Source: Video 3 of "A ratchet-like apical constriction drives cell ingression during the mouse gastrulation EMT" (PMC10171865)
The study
The authors film living mouse embryos cultured ex utero at embryonic day 7.5 (mid- to late-streak stage) and follow the apical surfaces of epiblast cells, the epithelium from which cells leave at the primitive streak, at the posterior midline, to form mesoderm.

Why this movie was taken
It is part of the basic description of cell behaviour in unperturbed embryos. The embryos carry a ZO-1-GFP knock-in fusion, which marks tight junctions and so outlines each cell's apical surface; here the signal is shown dark on a light background. Frames are projections of confocal z-stacks (1 µm steps), 5 min apart. Top panel: epiblast near the primitive streak, 0 to 125 min. Bottom panel: epiblast away from the streak, with the midline to the left, 0 to 55 min. Each panel has its own printed clock. Coloured dots appear to mark individual followed cells; the paper does not explain them. No scale bar is given, and whether both panels come from one embryo is not stated.

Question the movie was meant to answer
What do individual epiblast cells and their apical outlines do over time in these two regions?

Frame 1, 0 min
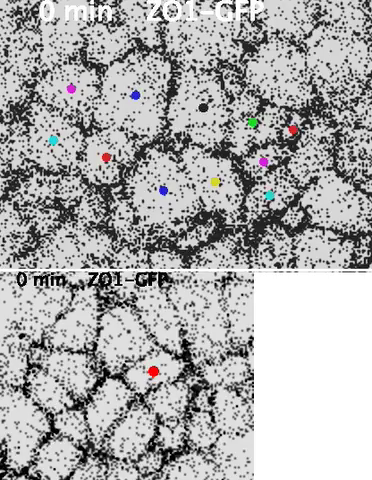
The posterior epiblast of this mouse embryo is a pseudostratified epithelium whose cells face the amniotic cavity with their apical surfaces and rest basally on a basement membrane. ZO-1, a scaffold at tight junctions, links the junctional belt to cortical actomyosin, so the ZO-1-GFP outline reports each cell's apical area and its contacts. At the streak, cells are known to undergo EMT: they shrink the apical surface, give up their junctions and leave basally as mesoderm, while remaining neighbours must close the gap to keep the sheet sealed. Division changes apical area too, because epithelial cells typically round up toward the apical surface in mitosis. Following single outlines should separate these fates and show whether shrinkage is steady, reversible or coordinated between neighbours, near the streak and away from it.

At the start, both regions are still continuous junctional networks. Near the streak, apical sizes are very mixed: broad followed cells lie a cell or two from a cluster of small followed ones, some of which may already be constricting, though one frame cannot show direction. Away from the streak, the single followed cell has a modest, elongated apex among neighbours of varied size. The heavy noise makes fine differences in junctional ZO-1 unreliable.

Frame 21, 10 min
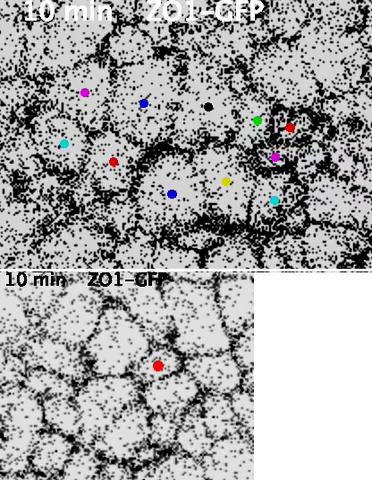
Apical areas are changing in selected cells of both regions while their neighbours stay broad. Near the streak, one cell in the small followed cluster is already tiny at 0 min, its open apex only two to three times its marker's footprint, and it stays about that small to 10 min. Any constriction that made it so happened before filming. Its partner beside it loses about half its open apex by 5 min and is still small at 10 min, within dense ZO-1. The other two in the cluster change less, so constriction looks cell by cell rather than simultaneous. Dense ZO-1 there probably reflects junctional belt crowding into a shorter perimeter, though local enrichment is possible. Actomyosin pulling on that belt is the likely driver, but is not labelled.

Away from the streak, the single followed cell shrinks at each step, to a little under 60% of its starting open apex by 10 min, and is still an open oval. Ten minutes cannot tell committed exit from a reversible fluctuation. Some contacts between broad cells fade, but noise makes true junction loss uncertain.

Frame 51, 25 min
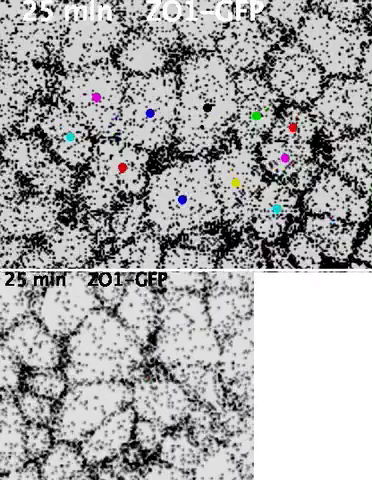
Away from the streak, the followed cell finishes closing its apex. Its open surface falls at every step, to under a fifth of the starting value at 20 min, when it is little wider than its marker. By 25 min no open outline or marker remains, only a small knot of ZO-1 where the surrounding cells meet. Those neighbours close ranks without a visible gap, so the junctional network probably stays sealed while the cell leaves the surface. Basal ingression fits, but the cell body is not visible, so delamination of a dying cell remains possible.

Near the streak, small apices can re-expand. The partner that shrank by 5 min is opening by 20 min, and the cell that began tiny opens by 25 min; both are clearly larger than at 10 min. The partner's earlier shrinkage was therefore reversible. Contractile pulses that relax before the smaller perimeter is stabilised could explain this, as could stretching by contracting neighbours; actomyosin is unseen. The broad followed cells persist, and the contacts around the tall one are distinct again, so their earlier fading was probably noise rather than junction loss.

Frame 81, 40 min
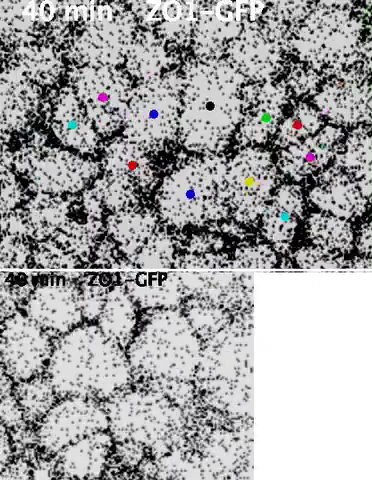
Near the streak, the cells of the original small pair go on opening rather than constricting. The partner widens from 25 to 35 min and gives some of this back by 40 min, while the cell that began tiny holds a modest open apex throughout. The cell between this pair and the tall broad cell keeps nearly the same area. Constriction instead starts beyond the cluster: on the far side of the tall cell, a small followed cell keeps its area to 30 min, then loses roughly a third or more by 35 to 40 min, and the broader cell above it has narrowed. Constriction therefore moves between cells rather than staying with those that were smallest first, although 5 min sampling could miss faster pulses and noise blurs small changes. The tall cell stays broad.

Away from the streak, no marked apex reappears. The ZO-1 knot spreads into a streak that at 35 min seems to enclose a thin sliver, then into a diffuse patch between the neighbours, consistent with junctions remodelling around the vacated site. Loss from the surface has now lasted 15 min, though the cell's destination remains unseen.

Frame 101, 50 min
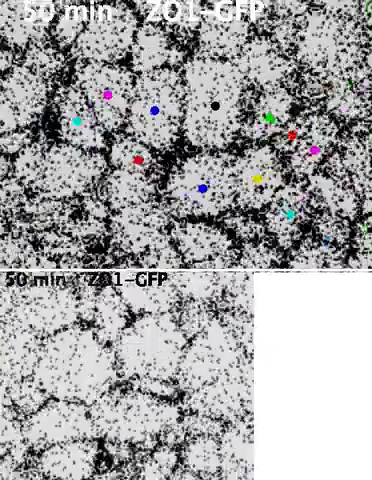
Near the streak, the cell of the pair that began tiny is constricting again. Its open apex, largest around 40 min, falls to a little over half of that by 50 min, wedged between its two followed neighbours. It remains open rather than fully closed. Its partner keeps a broad, open apex over the same 10 min. Adjacent cells are therefore out of phase, and a cell that had reopened can shrink again, as expected if each pulse of contraction is only partly stabilised.

On the other side of the tall cell, the small followed cell suspected of constricting at 40 min now has a compact, rounded apex ringed by ZO-1, about half its 30 min area, which strengthens that reading. The tall cell stays broad and becomes more rectangular, perhaps because its neighbours pull on its edges.

Away from the streak, broad cells meet along reshaped contacts and the sheet looks continuous. A narrow unmarked outline is now visible at 50 min between broad cells, beginning at the corner where the followed cell was lost. It could be a neighbour being squeezed, the lost cell showing a slit of surface again, or simply a remodelling junction.

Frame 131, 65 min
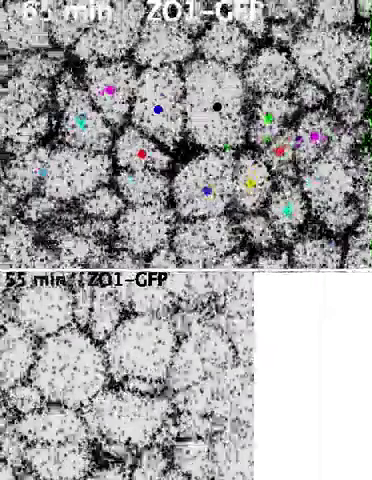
Near the streak, a small cell changes neighbours while staying constricted. The cell that began tiny keeps a small but open apex from 50 to 65 min, smallest around 60 min, as it slides past its partner toward the broader cells below the tall one. Such insertion between followed cells implies that junctions are being exchanged, not only shortened. The longer spell of small area suggests that some shrinkage is being held, as a ratchet would, but it does not show exit. Its partner stays an upright open apex to 60 min and loses about a quarter of it by 65 min. The followed cell below the tall cell's corner narrows into an upright oval, perhaps beginning its own constriction, while the tall cell stays broad. On the opposite flank, the compact cell becomes wedge-shaped and slightly larger rather than closing further, pointing toward a dense ZO-1 vertex, possibly a site of concentrated tension.

Away from the streak, recording ends at 55 min: broad cells share rounded contacts around the still-narrow outline beside the site of loss, whose identity and fate remain unresolved.

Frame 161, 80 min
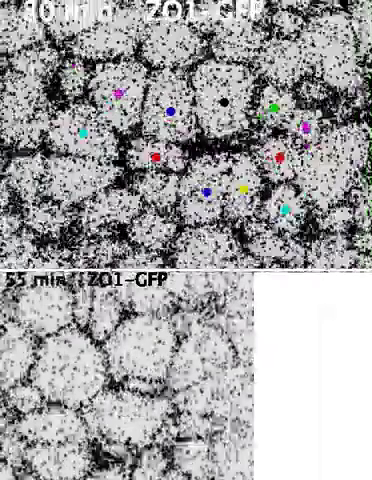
Near the streak, the pair swaps phase. The followed cell that was small from 50 to 65 min relaxes steadily and has a clearly rounded outline by 80 min, about twice its 60 min area. The ratchet suggested earlier therefore did not commit it to exit. It now sits beside the upright oval cell and the farthest small followed cell, contacts that its partner held at the start. The partner, open at 70 min, begins to shrink and has lost about a third of its apex by 80 min. The cell between this partner and the tall cell contracts sharply by 70 min, to little more than half its 65 min area, then recovers by 80 min. The upright oval cell also fails to keep narrowing; its contact with the broad cell beside it is hard to trace at 80 min, but noise could hide that junction.

ZO-1 concentrated at the vertex below the tall cell extends into a thick band beneath that cell, while the wedge-shaped cell flattens into a rectangle in line with it. Aligned junctions under shared tension could produce this, as supracellular actomyosin cables do in other epithelia. Crowded junctions or a tilted surface, thickened by projection, are alternatives. The tall cell stays broad.

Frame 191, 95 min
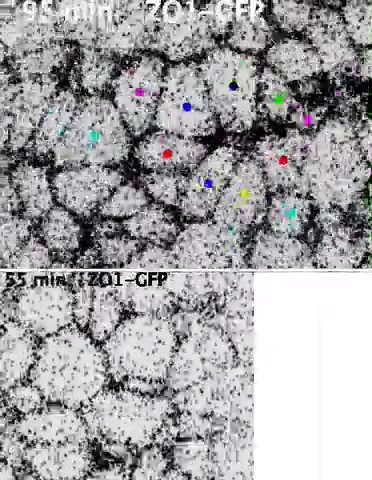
Near the streak, one cell constricts steadily while its former partner expands. The cell that began shrinking after 70 min loses more at each step, and by 95 min its open apex is under a third of its 75 min area, wedged into dense ZO-1. Its relaxed partner nearly doubles in area from 80 to 95 min. An unmarked neighbour next to the shrinking cell, a small ring at 80 min, shrinks by 85 to 90 min and can no longer be traced clearly in that dense ZO-1 by 95 min. It may have closed its apex, although noise and projected crowded junctions could hide a remaining outline.

Farther along the sheet, one broad followed cell narrows mainly after 85 min and tapers toward a ZO-1-rich vertex, as it might if it is starting to constrict or being squeezed by neighbours. Below the tall cell, the upright oval cell has enlarged since 80 min while its once broader neighbour has become slim, so area is passing between cells as well as being lost. Their contact is distinct again, so its fading at 80 min was not lasting junction loss. The thick ZO-1 band persists below the still-broad tall cell, favouring a lasting junctional arrangement over a brief pulse.

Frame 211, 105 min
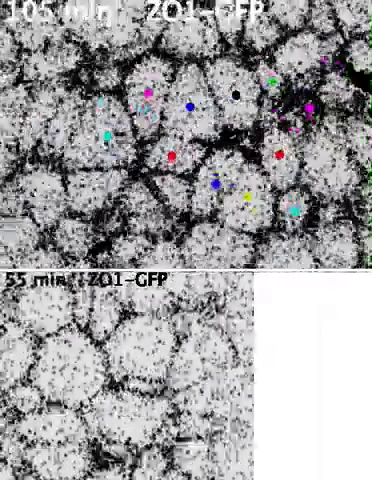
Near the streak, the steadily constricting cell finishes, or nearly finishes, closing its apex. A trace of open surface is still visible at 100 min, but by 105 min its marker lies in a dense ZO-1 patch with no outline around it. Its final decline from 75 to 105 min shows no visible reversal, unlike its earlier shrinkage and re-expansion. Reversible contractions giving way to held ones would fit a ratchet, as described in Drosophila mesoderm (PMC4445457), but myosin is unlabelled here. This is the expected last step at the surface before basal ingression, with the patch probably made of its collapsed belt and its neighbours' crowded junctions. Its body is unseen, so exit is not yet proven. Its former partner remains a broad open oval, while the cell between the closing cell and the tall cell shrinks to a small apex, mostly after 100 min. A small followed cell farther from the patch also shrinks steadily, to about half its 85 min area, within a clear ZO-1 ring.

The contact between the oval cell and its neighbour is hard to trace again, most of all at 100 min; this junction may carry little ZO-1. The tall cell stays broad and the thick ZO-1 band persists.

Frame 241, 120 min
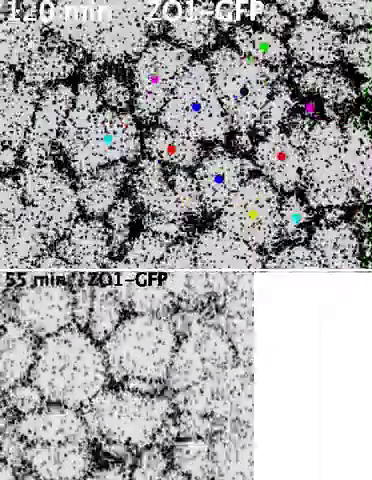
Near the streak, the closed cell now keeps its apex shut. From 105 to 120 min its marker stays in the dense ZO-1 patch with no open outline, which strengthens the case for exit, although its body remains unseen. Its former partner stays broadly open beside the patch, so it may be helping to take over the freed surface. An unmarked open apex also borders the patch; it may be the ring lost from view earlier, so that loss is not secure.

The cell between the patch and the tall cell shows the opposite outcome: it stays small to 115 min while moving away from the patch, then has a clear apex at 120 min. Shrinking next to a closing cell therefore does not commit a neighbour to follow. A second cell may be following, however: the small followed cell farther from the patch shrinks further, to about 40% of its 85 min area by 120 min.

The oval cell, now rounder, is broader than the neighbour that once exceeded it, and the contact between them is traceable again. The thick ZO-1 band below the tall cell thins and breaks into patches after 110 min, so local tension may have eased or the crowded junctions rearranged.

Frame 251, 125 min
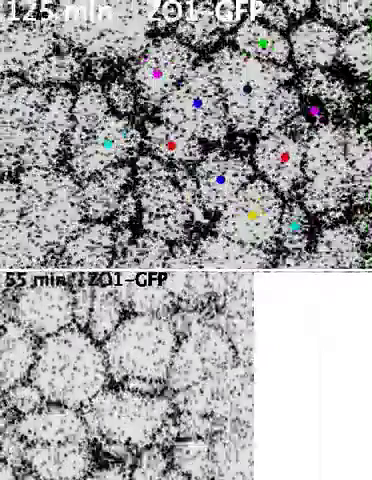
Near the streak, the closed cell stays shut to the end of the recording: its marker still lies in the dense ZO-1 patch with no open outline, about 20 min after closure. Together with its uninterrupted shrinkage over the preceding half hour, this makes exit the likelier reading, although the film ends without showing its body move basally. The neighbour that reopened at 120 min is still open, so nearby cells can share constriction without sharing its outcome. The second shrinking cell, farther from the patch, remains small at about half its 85 min area, and its fate is undecided.

ZO-1 below the still-broad tall cell remains patchy and does not recover its earlier extent, so the junctional arrangement there has at least partly dispersed; whether tension fell with it is unknown. Contacts on the far flank blur as noise rises, which does not show that junctions there are dissolving.

Overall, cells near the streak shrink out of step and many re-expand, one closes for good within the film, and the surrounding junctional network persists while cells exchange area and neighbours. The region away from the streak was last recorded at 55 min.

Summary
The posterior epiblast is an epithelium whose cells can leave through the primitive streak as mesoderm while their neighbours keep the sheet sealed. Apical area at the tight junctions, reported by ZO-1, is probably set by actomyosin pulling against neighbours, but force was not measured. Near the streak, small followed cells changed area out of step. In one adjacent pair, one cell was tiny from the start, opened by 25 min, was small again from 50 to 65 min without closing, then expanded severalfold. Its partner halved its apex by 5 min, reopened to a maximum around 35 min, then from about 75 min shrank without reversal, closed by 105 min and stayed shut to 125 min within dense ZO-1. The two slid past each other in between. A third neighbour was small from 105 to 115 min but reopened by 120 min; a fourth lost about half its apex after 85 min and stayed small. Of two adjoining larger cells, one lost over half its area while the other narrowed and then regrew. Away from the streak, the followed cell shrank at every step, lost its outline by 25 min and was not identified again by 55 min. Both losses fit basal exit, which was not seen directly.

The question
The movie answers this partly. Near the streak, apical outlines shrink, pause and re-expand asynchronously between neighbours. The 10, 25, 40, 65 and 80 min frames show reversals, and those from 80 to 125 min show one cell closing progressively and staying closed while its former partner widens. Away from the streak, the frames from 0 to 25 min show one cell closing without a visible reversal, and those to 55 min show a persisting junctional network, with a narrow unmarked outline of unknown identity beside the vacated site. Cells in both regions can therefore lose their apices. One followed cell away from the streak cannot establish how common this is, or a regional difference. Noise, 5 min sampling and unseen cell bodies leave faster pulses, brief junction loss and cell destination unresolved.

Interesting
First, the final closure took a similar time in both regions: about 25 min away from the streak from the start of filming, and about 30 min for the streak cell once its last decline began. The streak cell differed in its long reversible phase beforehand, whereas the other cell's earlier history was not filmed. Reversible contraction may precede a committed, ratcheted one, as in Drosophila mesoderm (PMC4445457). I am confident of the two closures, not of a shared mechanism or of ingression rather than cell death. Myosin II imaged with ZO-1, plus a membrane label and caspase reporter followed in depth, would test this.

Second, the cell beside the closing streak cell shrank and then re-expanded by 120 min. Closure may compress neighbours passively, or each may contract actively but lack a stabilising step. Crowding promotes basal delamination in mouse epiblast-like cultures (PMC7616279), so passive compression could matter too. The reversal is fairly clear, its cause a guess. Laser-cutting junctions while imaging myosin would help separate these.

Third, dense ZO-1 spread into a band below the tall, broad cell by 80 min, thinned after 110 min and had not regained its extent at 125 min. It could mark shared tension or merely crowded, projected junctions; confidence is low. Unprojected stacks, myosin imaging and recoil after laser cuts would help decide.

